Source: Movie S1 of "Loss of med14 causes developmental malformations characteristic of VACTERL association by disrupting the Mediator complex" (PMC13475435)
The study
The authors study MED14, the largest subunit of the Mediator complex, which works with RNA polymerase II in transcription. They compare wild-type zebrafish with a CRISPR/Cas9 med14 mutant line (17-bp deletion) and examine several organs, including the heart, pectoral fin, vertebrae, cloaca and pronephros (embryonic kidney).

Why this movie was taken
It is the wild-type control of a dye assay of gut and cloaca function. In zebrafish the posterior gut joins the cloaca, the external opening of the gut near the pronephric duct. Red-fluorescent rhodamine dextran was injected into the anterior gut of a living wild-type embryo at about 112 h post fertilisation; imaging was about 8 h later, at 5 days (about 120 h). Red is the rhodamine signal; the grey image appears to be transmitted light. There is a single panel. A scale bar is drawn but its length is not given; frame interval and total duration are not stated, and no clock is printed.

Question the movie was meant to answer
In a wild-type embryo, how does the injected dye behave in the gut and around the cloaca over time?

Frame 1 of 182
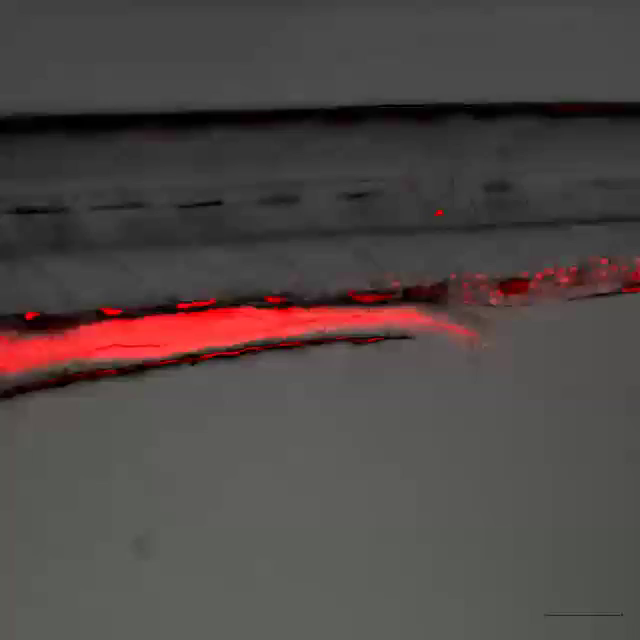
The posterior gut of this 5-day wild-type larva is loaded with dye right down to its outlet. The hindgut is an epithelial tube wrapped in smooth muscle. In other zebrafish larvae from 4 days on, weak waves, probably slow waves, run tailward along the gut at roughly one to two cycles per minute, and stronger contractions expel a bolus [PMC8821699]. The pronephric ducts also open at the cloaca, carrying urine [PMC7426641]. Rhodamine dextran is a large sugar polymer that the gut is not expected to digest or absorb readily, so it should mainly report where luminal contents go. The assay asks whether the passage is open and whether the gut can drive material through it.

About 8 h after injection far forward, the dextran fills a broad hindgut lumen and narrows to a thin strand bending toward the vent on the belly side. So the gut has already carried dye to its end, and the strand suggests a continuous, narrow cloacal channel. No distinct plume lies in the water outside, so one frame cannot show release.

Signal also dots the tissue behind the vent, around the caudal vein. Scavenger endothelium or macrophages may have taken up dextran that leaked into blood at injection; the patches along the dark pigment bordering the gut could be autofluorescence.

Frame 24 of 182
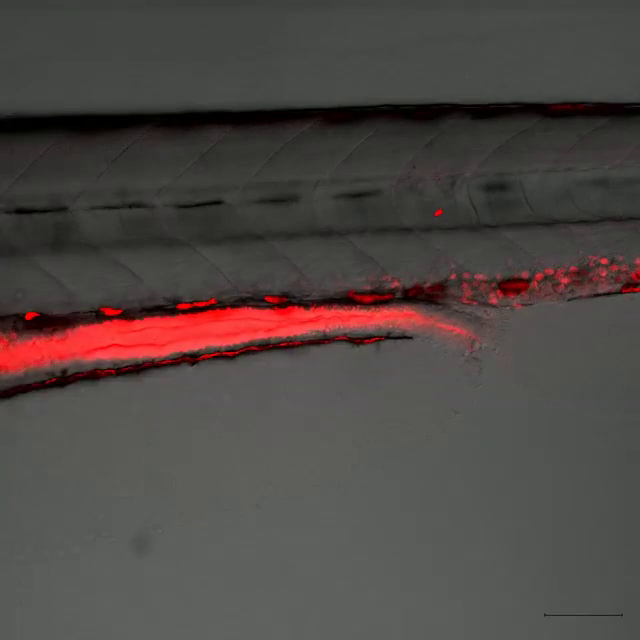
The hindgut is already moving its load tailward, but the outlet does not yield. A weak wave fills the distal hindgut until dextran forms a blunt bulge at the bend before the vent, about doubling the column's width there; the column then thins back without widening the strand beyond. The swelling shows a little earlier upstream than at the bend, so circular muscle farther forward is probably pushing contents tailward, although no deep constriction is visible. A fainter filling of the same kind came several frames earlier. The larger reservoir keeps its width, so these waves shift contents without emptying the gut.

The finer detail is mostly the video compression clearing, not tissue change. It shows a finely ragged dye edge against an unlabelled wall, probably where dextran meets the uneven epithelial surface, and thin dark lengthwise streaks that could be mucosal folds or undyed mucus.

At the cloaca, the strand still reaches the vent, where faint specks and a small wisp of mostly unlabelled material lie just outside. Some contents may be seeping out or clinging as mucus, but nothing resembles a bolus being expelled.

Behind the vent, the dots resolve into rounded, roughly cell-sized bodies that stay in place. This favours dextran held in resident cells around the caudal vein over dye circulating in blood.

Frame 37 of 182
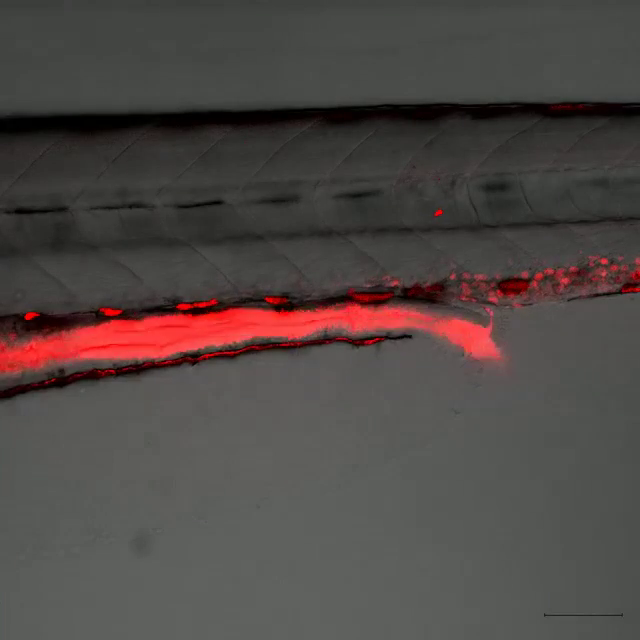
The hindgut has begun to empty, in pulses rather than as a steady leak. A new load first bulges at the bend. The terminal gut then fills, turning the thin strand into a broad column, and in the same step a dent appears in the dorsal side of the dye column well upstream. Narrowing then spreads into the distal hindgut as dextran spills outside. The outlet thins again while the column behind the narrowed stretch swells, and this new load next passes through into a second, larger flared mass ending in a diffuse edge in the water. This order fits smooth muscle squeezing contents tailward while the vent yields, with a second push following within a few frames, though the frames cannot separate active sphincter relaxation from passive stretching. The larger hindgut load upstream is only slightly reduced.

The earlier thin strand therefore showed a nearly closed, distensible outlet, not a fixed narrow channel.

A fine line of dextran now runs upward behind the outlet, toward the tail tissue. It appears with the first discharge, fades, and returns with the second. Dye is probably coating the rear edge of the vent or the groove beside the pronephric opening; entry into the duct itself is possible but not shown.

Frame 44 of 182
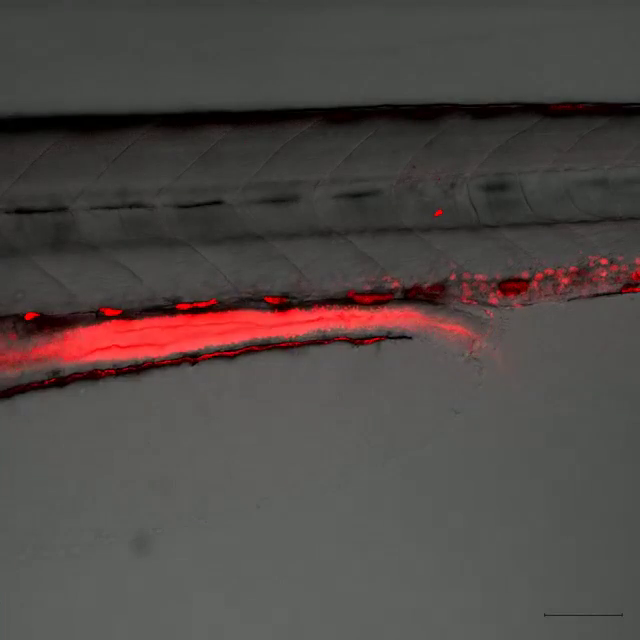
The vent is closing down after the pulse, and the terminal gut empties with it. The flared dextran mass shrinks first at its outer end. The channel behind it then thins back to a faint strand, leaving a wisp and a few specks at the opening. Wall muscle, elastic recoil or both could be narrowing the outlet; pale tissue now flanks the strand where dye had filled the lumen. Only a very faint haze of expelled dextran remains outside, so most of it has probably dispersed in the water or drifted out of focus. The column just upstream does not visibly widen, which favours expulsion, though a small backflow could go unnoticed.

The fine line behind the outlet fades in step with the pulse. This fits a brief coating of the rear vent better than dye retained in the pronephric duct.

Most of the hindgut load remains. At the most anterior visible stretch, the dextran column has abruptly become narrower and dimmer, possibly the start of another contraction moving tailward, though this interval does not show it travelling.

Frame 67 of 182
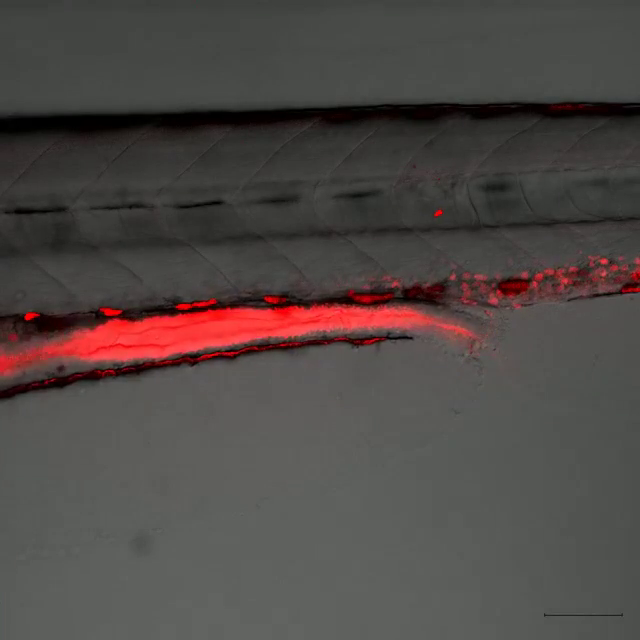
The hindgut sends three weak waves tailward, and each stops at the bend while the vent stays nearly closed. About every ten frames, the most anterior visible stretch of the dextran column narrows and dims; the reservoir just behind it and then the distal hindgut swell, and dye presses toward the bend. The first two waves also bulge the bend itself, and the third has only just begun to fill the distal hindgut. The far-forward narrowing that I noted as a possible new wave was therefore the start of the first of these. Circular muscle far forward is probably squeezing contents tailward at a steady rhythm, as slow-wave-like movements do in other zebrafish larvae [PMC8821699], but the squeeze is too weak, or outlet resistance too high, to open the channel.

Between waves the distal column thins back and the far-forward lumen refills, so contents slip back or spread along the gut, which mixes them. The dark streaks within the dye change shape, which suits contents or mucosal folds being rearranged. Near the outlet the strand flickers in strength without forming another flared discharge. Probably a little dye moves into the terminal gut, while resistance at the vent holds most of it back.

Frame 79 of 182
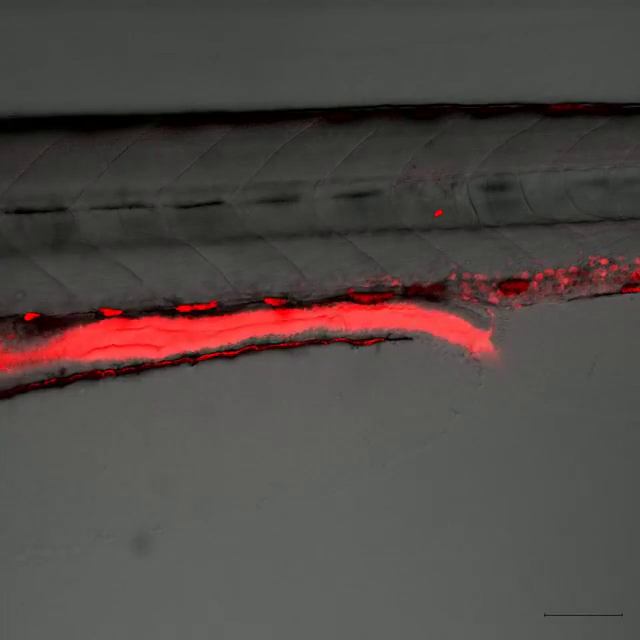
The hindgut has started a second emptying pulse, so the vent's opening is repeatable. A smaller attempt comes first, as the wave already under way reaches the bend: the terminal strand thickens with dextran toward the outlet, then thins back. About ten frames after that wave filled the distal hindgut, the next one arrives: the far-forward neck narrows, the hindgut ahead of it swells, and in the following step the terminal gut fills abruptly into a broad column ending in a flared mass at the vent, with only a small diffuse fringe in the water. Dye has therefore reached the opening, but discharge is just beginning.

The two-step pattern suggests that one wave was held back at the outlet and that the next, helped by a stronger push, a drop in outlet resistance, or both, widened the channel. The hindgut column upstream of the bend becomes slimmer as the terminal gut fills, which fits transfer tailward from this reservoir.

The fine upward line behind the outlet returns with the flare. This second coincidence strengthens the idea that dextran briefly coats the rear vent or groove, without excluding transient entry into a neighbouring duct.

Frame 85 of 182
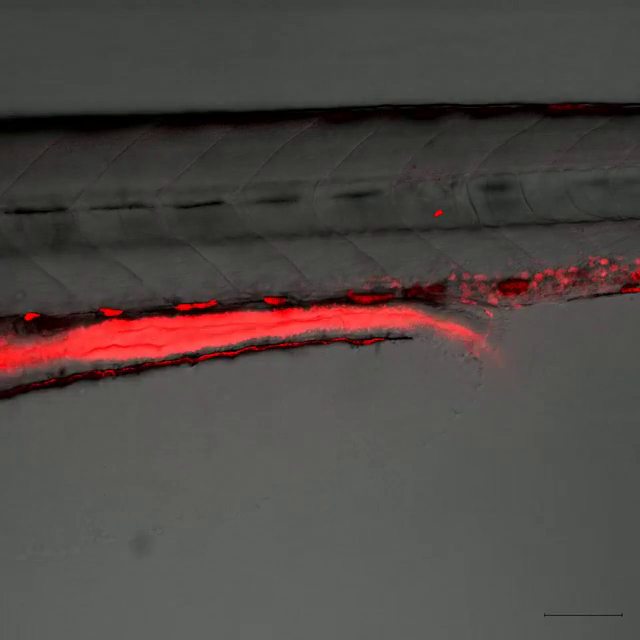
The hindgut completes its second emptying pulse, and this time the squeeze behind it is easier to see. Dextran first spills farther into the water while the terminal gut stays broad. The terminal column then narrows at the bend upstream of the vent while the mass at the opening is still bright. Only after that does the vent-side dye fade, leaving a tapered strand and a wisp. This upstream-to-vent order favours circular muscle pushing contents out, with elastic recoil probably helping, over a vent that simply shuts first. Pale wall tissue moves into the space the dye occupied.

The distal hindgut column also ends slimmer, with no visible widening upstream, so most of this dye probably left rather than flowing back. Far forward, the neck of the column becomes fuller and brighter, suggesting local relaxation or fresh delivery into the reservoir.

The fine line behind the outlet fades as discharge ends, again suggesting transient coating of the rear vent. The large remaining load makes this partial emptying.

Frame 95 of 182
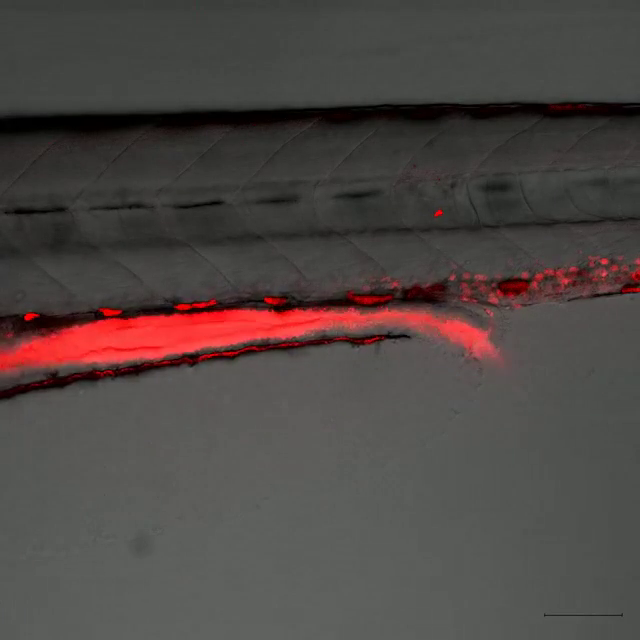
The hindgut launches a third pulse soon after the second, and this one exposes the squeeze upstream of the vent. The far-forward neck narrows and the distal hindgut refills, bulging just before the bend while the outlet beyond is still narrow. Dextran then widens the terminal gut to the opening. Only after that does the distal column narrow and dim, mainly from its ventral side, with pale wall tissue occupying the space, while the terminal gut stays bright and flared.

This gives the clearest evidence so far that contracting wall muscle drives contents from the reservoir into the outlet. The bulge before the bend suggests that pressure or volume built up against outlet resistance before it yielded. Expulsion is still only partial, as just a small fringe lies in the water.

This opening comes about ten frames after the last, the same spacing as the weaker waves seen during the longer pause. The push therefore seems to keep a steady beat, and what varies is whether a given beat opens the outlet. The line behind the outlet is less distinct this time, so it does not follow every discharge equally.

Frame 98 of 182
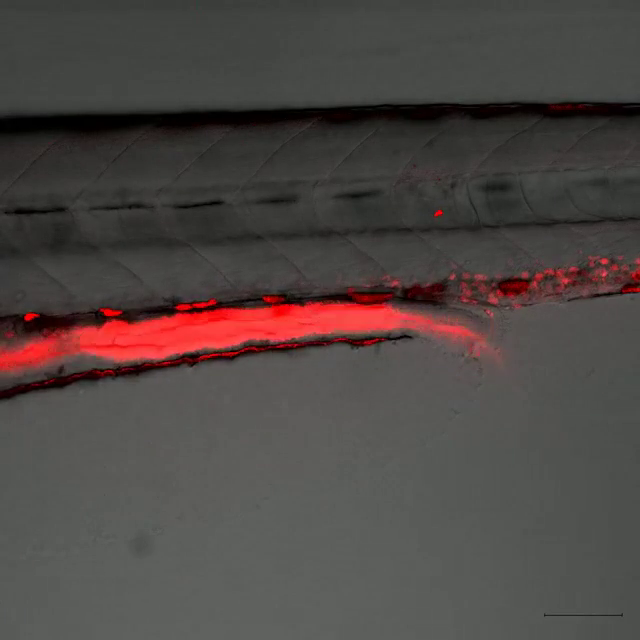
The third pulse ends at the vent while the hindgut behind it reloads. The distal segment that had just been squeezed now reopens: a blunt, bright front of dextran advances tailward through it to the bend, pushing the dye edge out toward both walls. As the front arrives, the terminal gut thins to a tapered strand, leaving a faint fringe at the opening.

Farther forward, the column pinches and dims at a neck behind the filled segment. This pairing of upstream narrowing with downstream widening is the clearest sign so far of contents moving along the hindgut. Circular muscle is probably contracting behind the load while the distal wall relaxes or is passively stretched ahead of it. The load stops at the bend, so outlet resistance has probably risen again.

The plume outside does not grow as the terminal gut empties, so some dye may have slipped back into the reopening segment rather than all being expelled.

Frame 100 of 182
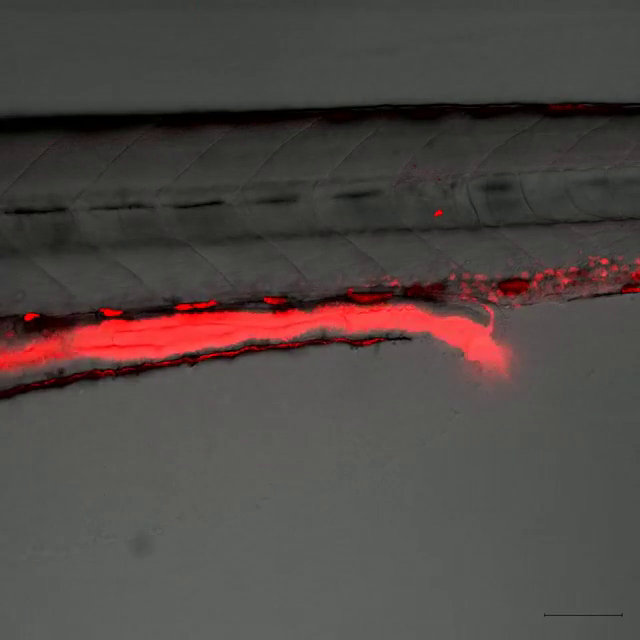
The hindgut fires a fourth pulse almost as soon as it has reloaded. The load first waits at the bend, with the vent still reduced to a faint strand. Then, within a single frame step, dextran fills the terminal gut from wall to wall and flares at the opening with a small diffuse fringe. The distal hindgut that had just refilled is already slimmer, indented dorsally and drawn in ventrally, so its contents have probably been squeezed straight into the outlet. Filling this quickly after a hold fits strong circular contraction against resistance that suddenly gives way; whether the vent muscle relaxes actively remains unresolved. The wider load farther forward changes little, so the squeeze appears confined mainly to the distal segment.

The line behind the outlet returns sharply, now hooking forward at its upper end. That shape suggests dye entering a narrow recess, perhaps the end of the pronephric duct, making simple surface coating less certain than I suggested.

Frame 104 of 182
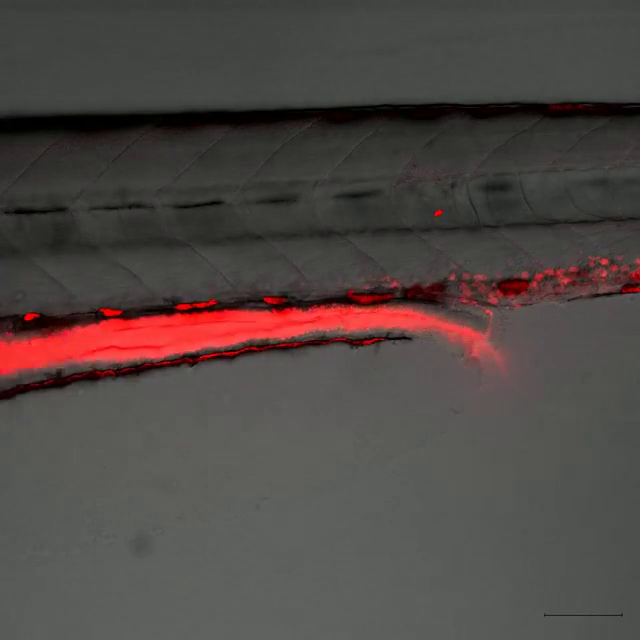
The fourth pulse ends, and the vent closes more slowly than it opened. The terminal gut stays broad at first, then narrows at the bend while the mass at the opening is still bright. Finally it thins to a tapered strand with a wisp at the vent. The dorsal dent in the dextran column smooths out during this emptying, so the squeeze has probably moved into the terminal gut or relaxed behind it. A faint haze spreads in the water as the flare shrinks, showing that some contents truly left, although backflow of the rest remains possible.

Farther forward, the pinched neck of the column opens into a wide, bright lumen as the outlet empties. The wall there has probably relaxed, admitting dye from farther forward or letting the hindgut load spread back. The distal segment does not swell as it did after the third pulse, so reloading near the bend has not begun.

The hooked line behind the outlet thins but outlasts the flare, consistent with dye lingering in a recess without identifying it as the pronephric duct.

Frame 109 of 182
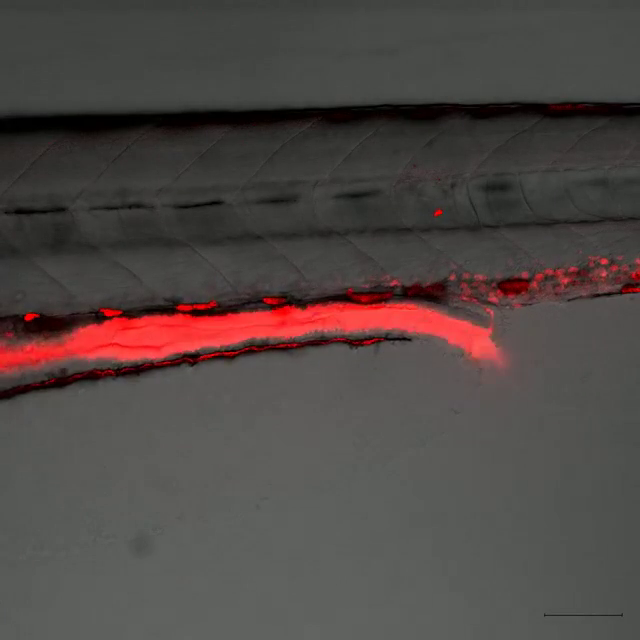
The hindgut reloads and begins a fifth pulse, repeating the sequence of filling, hold at the bend, then sudden opening. The far-forward lumen narrows again almost at once, and the distal segment gradually fills while the vent stays a thin strand. Dextran then collects as a blunt bulge just before the bend, and within one frame step the terminal gut is broad and flared at the opening.

The forward narrowing paired with distal filling recurs from the previous reload, so circular muscle there is probably pushing contents tailward. Unlike in the fourth pulse, the distal segment is still full, even slightly wider, when the outlet opens. Its local squeeze has therefore not visibly begun, and pressure from upstream, a fall in vent resistance, or both could have opened the channel.

Only a small fringe lies in the water, so discharge is just starting. The line behind the outlet brightens again where it meets the flare, which supports refilling from the vent.

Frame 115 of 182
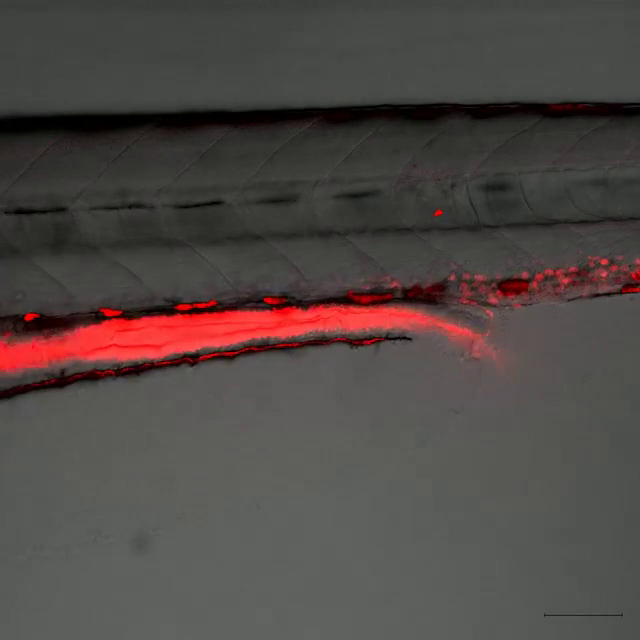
The hindgut completes its fifth pulse, and the local squeeze missing when the vent opened now appears late. The terminal gut first stays broad while the fringe of dextran outside lengthens, so material is leaving. The column then tapers at the bend, drawing away from both walls while the mass at the vent is still bright, before the outlet thins to a strand with a wisp. A faint haze spreads in the water as this happens.

The distal hindgut also slims modestly, without swelling upstream of the bend. Here, then, accumulated pressure or a fall in vent resistance probably opened the channel, and circular muscle contraction, perhaps helped by recoil, then cleared it. In the fourth pulse the distal squeeze was already visible at opening, so its timing relative to the vent varies.

The far-forward lumen brightens and widens again as the outlet empties, as in the fourth pulse, suggesting wall relaxation and refilling, though some spread back from the reservoir remains possible. The line behind the outlet fades but persists as a thin trace.

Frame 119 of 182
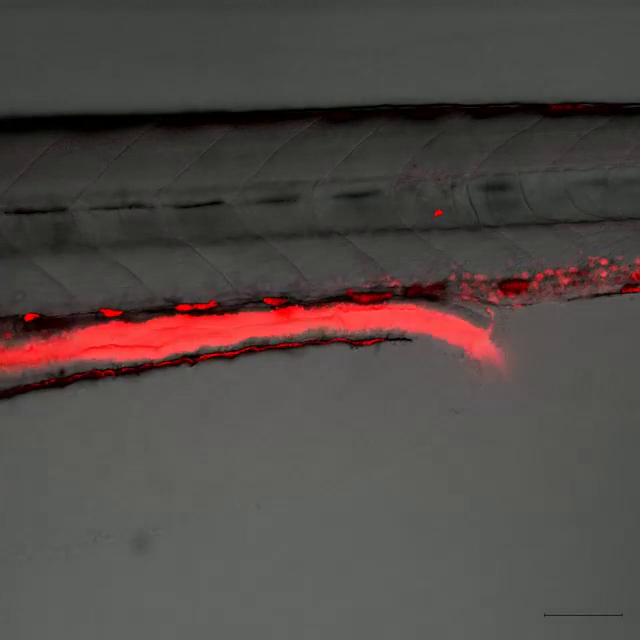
The hindgut starts a sixth pulse almost straight after the fifth, and this time the outlet opens in stages. The terminal strand first thins to its narrowest as the last discharge clears, while dextran gathers just before the bend. The terminal gut then fills as a wedge, broad at the bend and still tapered at the vent. Only afterward does it widen along its whole length and flare at the opening, with a small fringe in the water.

This bend-to-vent order favours contents pressing the channel open from behind over a vent that opens first, though descending relaxation of the wall muscle could look the same. The distal segment stays full, as at the fifth opening, so its local squeeze is not yet evident. Far forward, the lumen narrows again, consistent with circular muscle supplying the push there.

The line behind the outlet brightens from a faint trace only once the flare reaches it, again supporting refilling from the vent.

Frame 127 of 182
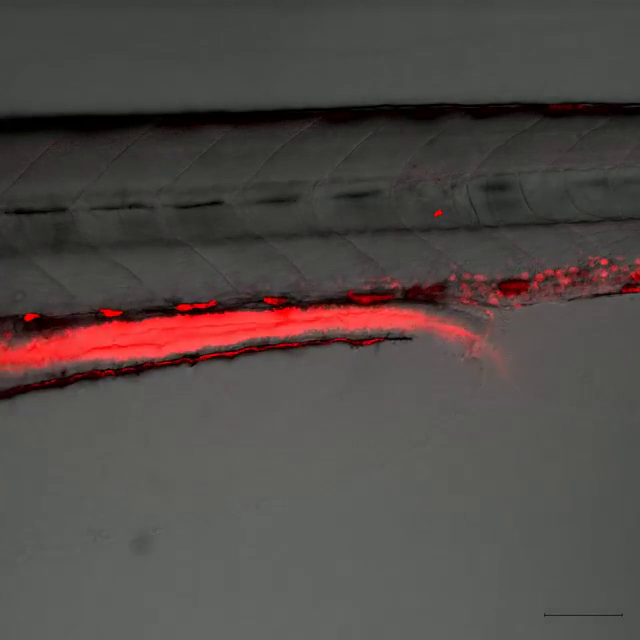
The hindgut completes its sixth pulse, with a brief squeeze at the bend followed by a fast collapse of the outlet. The dorsal wall first presses into the dextran column at the bend while the distal segment just upstream bulges and the vent stays flared. Circular muscle is probably contracting locally between the reservoir and the outlet, though an incoming load meeting a stiff bend could look similar. The dent then smooths out and the bulge slims while the terminal gut remains broad, so some of that load probably passed through. Within about one frame step, the outlet then shrinks to a tapered strand, leaving a diffuse trail in the water, faster than the closure after the fourth pulse.

The distal column ends slimmer, favouring net expulsion over backflow. The far-forward lumen does not clearly widen this time, so its reopening is not tightly tied to outlet emptying. The hooked line behind the vent stays bright through the flare, then fades to a trace, as before.

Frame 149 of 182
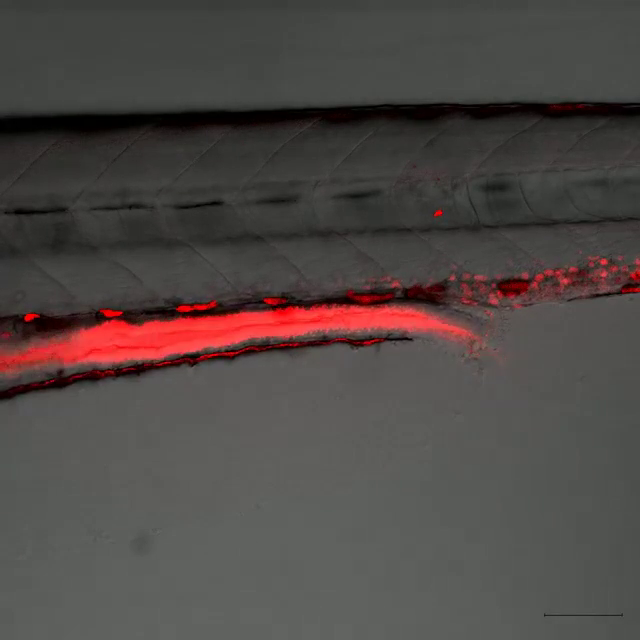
The hindgut makes one more small push, then falls back to waves that stop short of the vent. Early on, dextran fills the bend, a separate small mass forms in the terminal gut beyond a narrow waist, and this mass moves on to the vent as a brief, modest flare. The line behind the outlet brightens for a moment, so a little dye probably passes through, but the trail in the water does not visibly grow and the outlet soon thins back. This suggests a local circular-muscle squeeze that opened the channel only slightly.

About ten frames later another wave bulges the bend without opening the outlet. The trail in the water then fades to a few specks, and the line behind the vent almost disappears, so little new dye is leaving. The waves have not stopped; they now meet an outlet that holds, either because each push is weaker or because resistance at the vent is higher. A full reservoir and a steady rhythm are thus not enough to produce expulsion.

Near the end, the far-forward lumen narrows and dims abruptly behind a blunt shoulder of dye, and the distal hindgut begins to swell. Circular muscle there is probably launching the next wave, which has not yet reached the vent.

